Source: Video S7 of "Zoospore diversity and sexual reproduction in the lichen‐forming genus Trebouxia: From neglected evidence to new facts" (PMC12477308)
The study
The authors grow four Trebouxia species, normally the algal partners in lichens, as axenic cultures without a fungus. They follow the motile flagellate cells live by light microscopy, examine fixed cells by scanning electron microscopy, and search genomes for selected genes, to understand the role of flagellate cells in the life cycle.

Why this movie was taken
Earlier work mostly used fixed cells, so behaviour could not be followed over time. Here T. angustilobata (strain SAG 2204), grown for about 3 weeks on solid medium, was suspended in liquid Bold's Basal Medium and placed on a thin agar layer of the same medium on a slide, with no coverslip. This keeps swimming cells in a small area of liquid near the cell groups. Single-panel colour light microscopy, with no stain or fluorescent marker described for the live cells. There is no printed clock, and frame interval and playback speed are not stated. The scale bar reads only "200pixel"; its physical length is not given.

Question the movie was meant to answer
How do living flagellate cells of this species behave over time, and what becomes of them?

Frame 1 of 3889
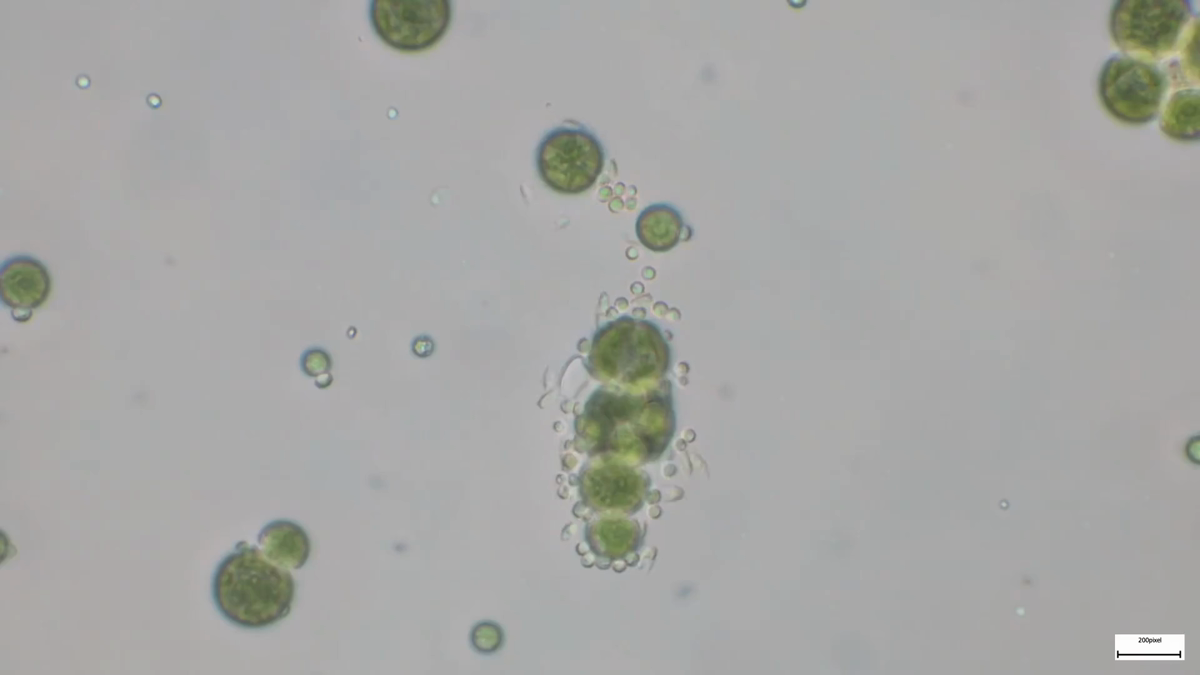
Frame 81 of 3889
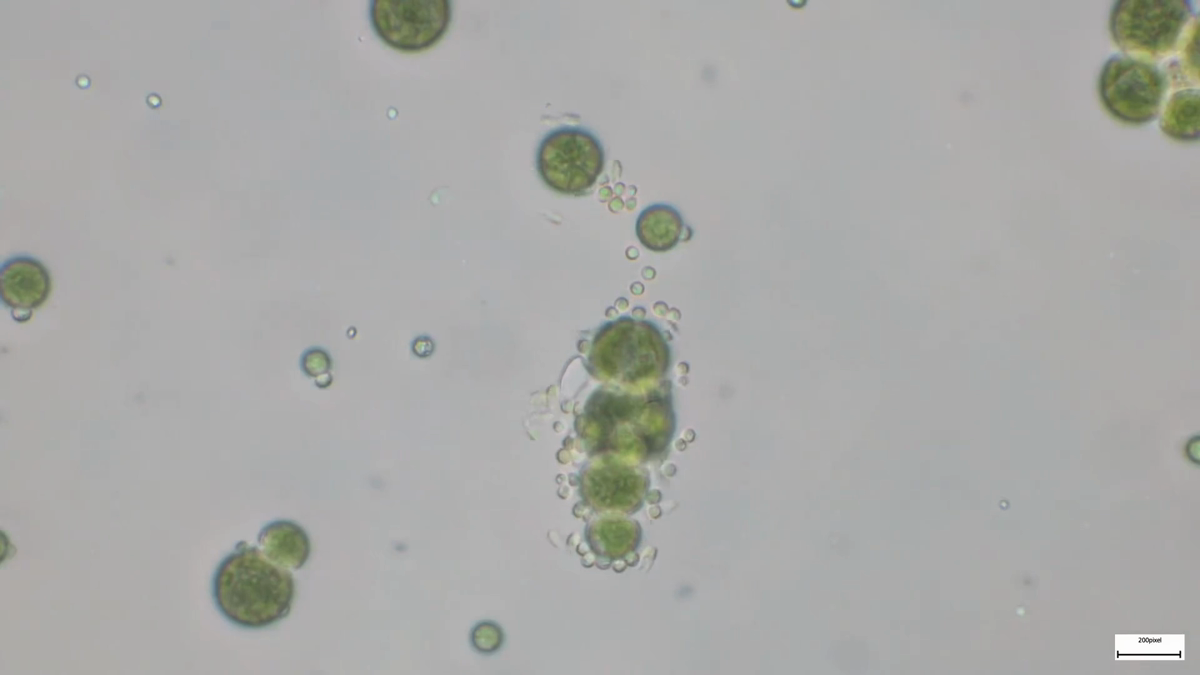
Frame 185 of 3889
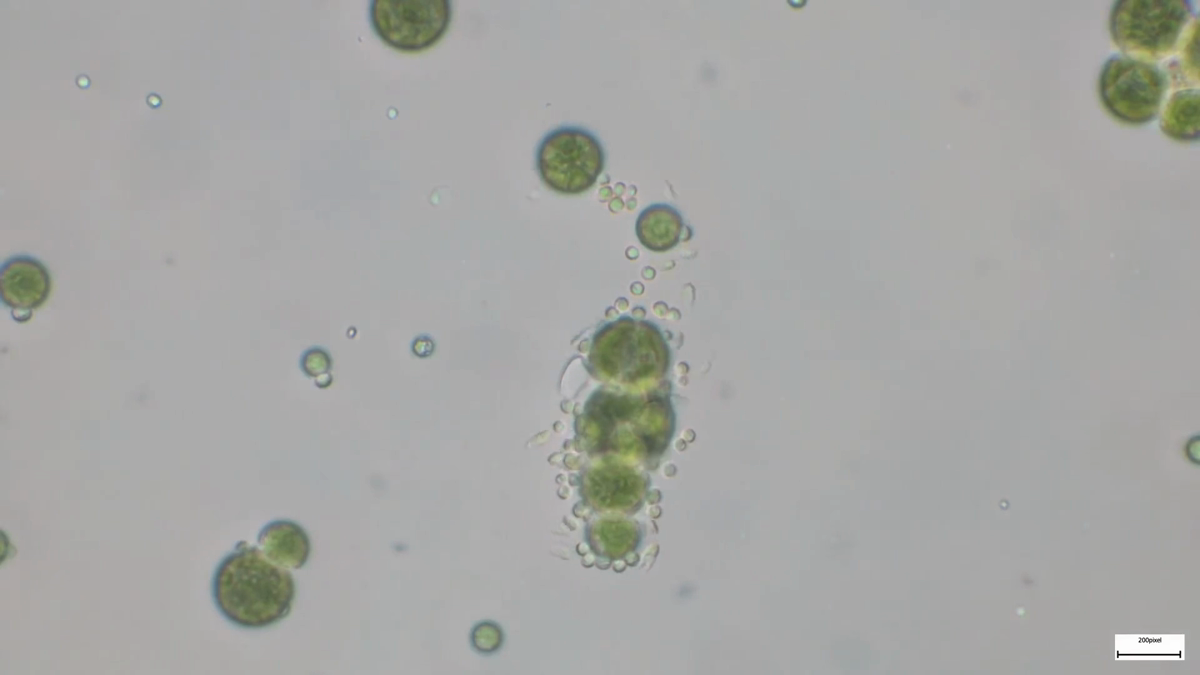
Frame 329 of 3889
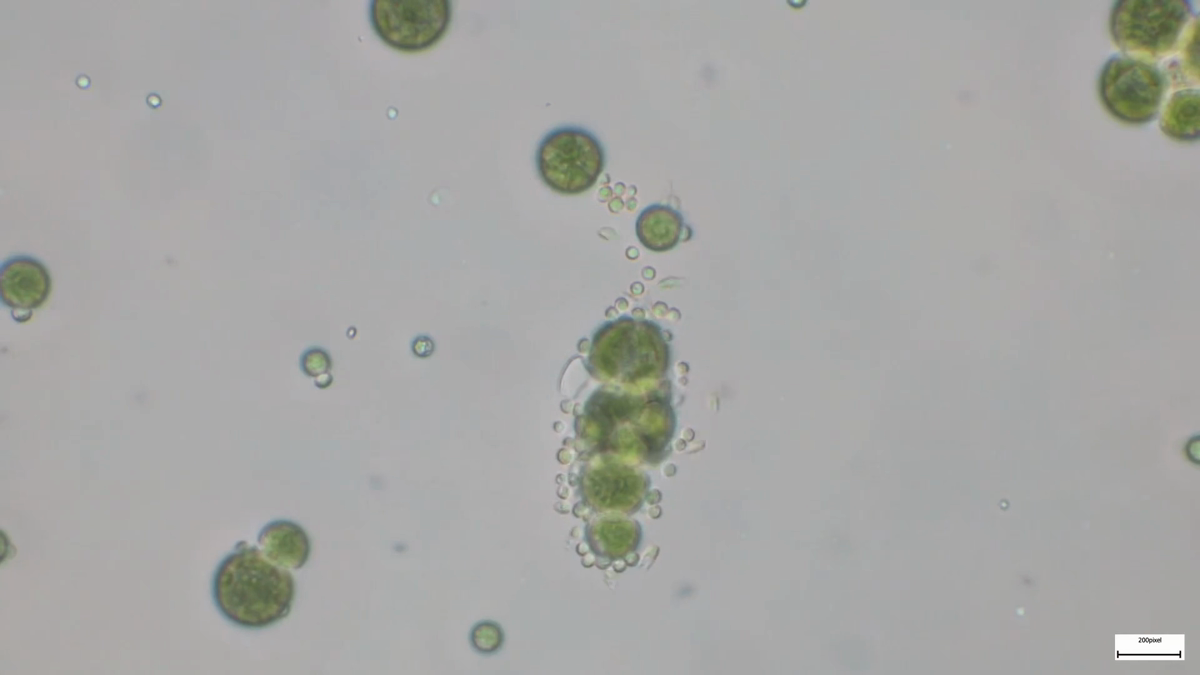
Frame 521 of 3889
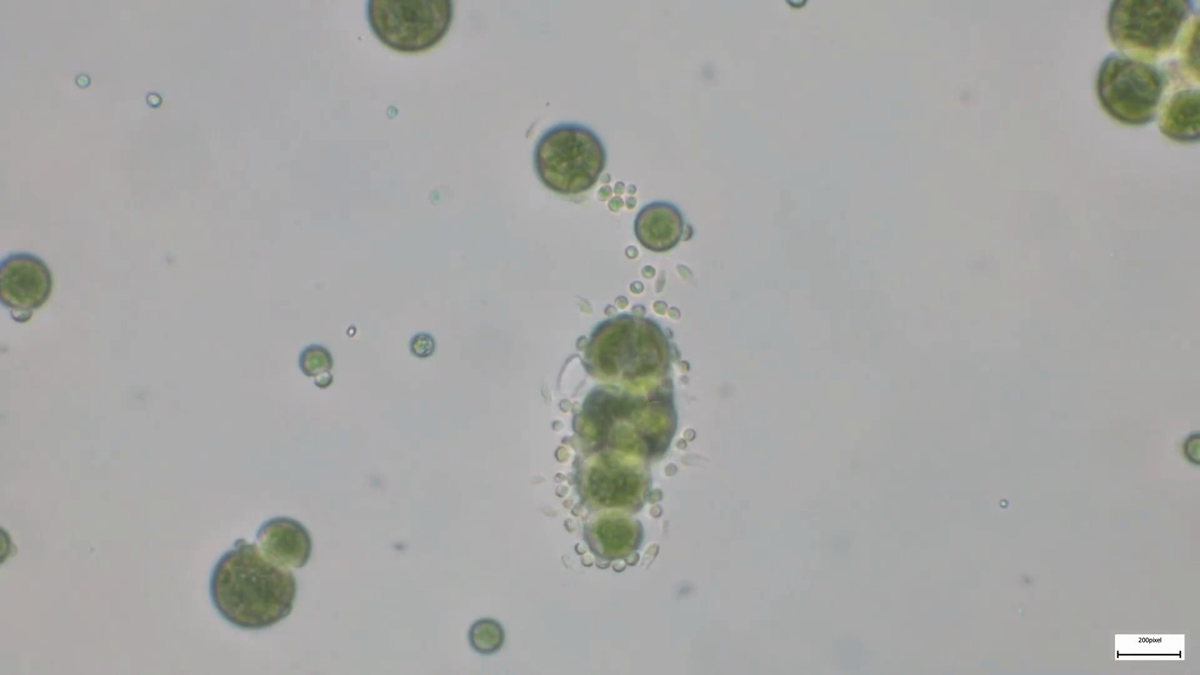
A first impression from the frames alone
A forked, two-tipped body slowly closes into one circular cell larger than its resting neighbours. Seen in closer views while taking the notes: one body keeps nearly the same place, its two pale tips draw together (almost undivided by about frame 2234), and it shortens to a smooth circle with one compact chloroplast by about frame 3305. Known: gametes of some green algae fuse and round into a zygote. Inference: this may be late rear-to-front fusion caught live, which fixed cells cannot show. A single flagellate with a forked-looking pale end that settles is the alternative; the join, nuclei, flagella and a wall are not resolved.

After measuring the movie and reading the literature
Two swimming algal cells merge and round up
One two-tipped body beside a group of lichen algae slowly closes its fork and rounds into a ball, and it is the same gamete fusion that the authors made this video to show and followed for ten days in their Figure 6.

The change seen by the first reader is real in one body of one movie, but it is the published subject of that movie, and the claim of larger size does not hold firmly.

Swimming cells of the lichen alga Trebouxia angustilobata move around a stack of larger green cells. Beside the lowest sits a body with one green cap and two colourless tips. Across the tips there are two dark dips about 8 pixels apart up to at least frame 421; one weakens by about 1400-1600, and one main dip is left by 1961. The body shortens from about 30 to 16-17 pixels by hand reading. An imperfect automatic outline also shortens, though not at first and without itself becoming round. The last rounding falls between about frames 3193 and 3291. Drift is about a pixel, no kept frames repeat, and focus is stable while the body rounds. It does not stay quite still: at about 932-1114 it shifts and looks narrow and single-tipped, then shows both tips again, as two cells side by side would.

The finished ball measures about 15.7 pixels against a median of 14.3 for 25 resting cells, and 6 of the 25 are as large or larger. It exceeds the best-isolated neighbours, but size cannot show that two cells went into it. I could not follow a single settling flagellate as a control.

The best explanation is gamete fusion, joined at the rear and closing towards the flagellar ends. From the movie alone a single settling cell stays possible, because first contact, flagella and nuclei are not seen. The source paper supplies most of what is missing. Video S7 is captioned as exactly this event, and arrowheads in Figure 6 point to this body and follow it to day 10, when the authors report its chloroplast dividing into four. Their electron micrographs show joined pairs and four-flagellate cells. They also remark on its single chloroplast and call the settled cell identical in size to its neighbours, which fits my measurement better than 'larger'.

In three other movies captioned as fusions I identified no pair (0 of 3), because my sampling was too coarse. Those fusions are described as opposite-facing, so the same-side kind rests on this one event and the authors' micrographs. Nuclear union and a true zygote remain inferred; the authors write 'putative' too. Nothing is left as new.

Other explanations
1. A single flagellate with a forked-looking colourless end that settles (about 0.08). For: one green cap from frame 1; final diameter within the neighbours' range (6 of 25 as large or larger); volume ratio 1.3. Against: two well-separated tips persist over hundreds of frames and are seen again after the body moves; the authors' fusion series and SEM. Inferred, not excluded by this movie alone.
2. Incomplete cell division (about 0.01). For: similar shape. Against: the fork closes rather than opens; the paper describes flagellates as formed inside mother cells.
3. Chance overlap of two cells, or a focus effect (about 0.01). For: a focus dip at 560-1300. Against: the fork is sharp before the dip, the body moves as one and rounds in stable focus.

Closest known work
PMC12477308 (opened; source paper): same body, event, reading and movie. Nothing is left as new; the one difference, 'larger than its neighbours', is contradicted by the paper and not established by my measurement.
PMC12835649 (passages opened; Bio-protocol 2026, same method): names gamete fusion as an outcome; the passages read give no new analysis of this event.
Gazquez et al. 2024 on T. lynniae (not opened; only as cited): DNA content evidence for gametes and zygotes.
Ahmadjian 1960 and Warén 1920 (not opened; as cited): illustrated gamete fusions in Trebouxia.

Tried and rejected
Body area from a colour-distance mask leaked along the edge of the big cell, and a stricter mask missed the pale tips and half the rounded cell. Both areas fall (about 483 to 220 and 213 to 154 px), but neither is a sound volume test, and only Feret length is quoted beside hand readings. Green-signal sums jumped with focus and could not count chloroplasts. A cell on the left (c24), round by about frame 603 and 16.3 px wide, was tried as a single-settler control, but whether it came from one or two swimmers could not be followed. Fusing pairs in S5, S6 and S8 were not found at the sampling used. Literature searches found nothing closer than the source.

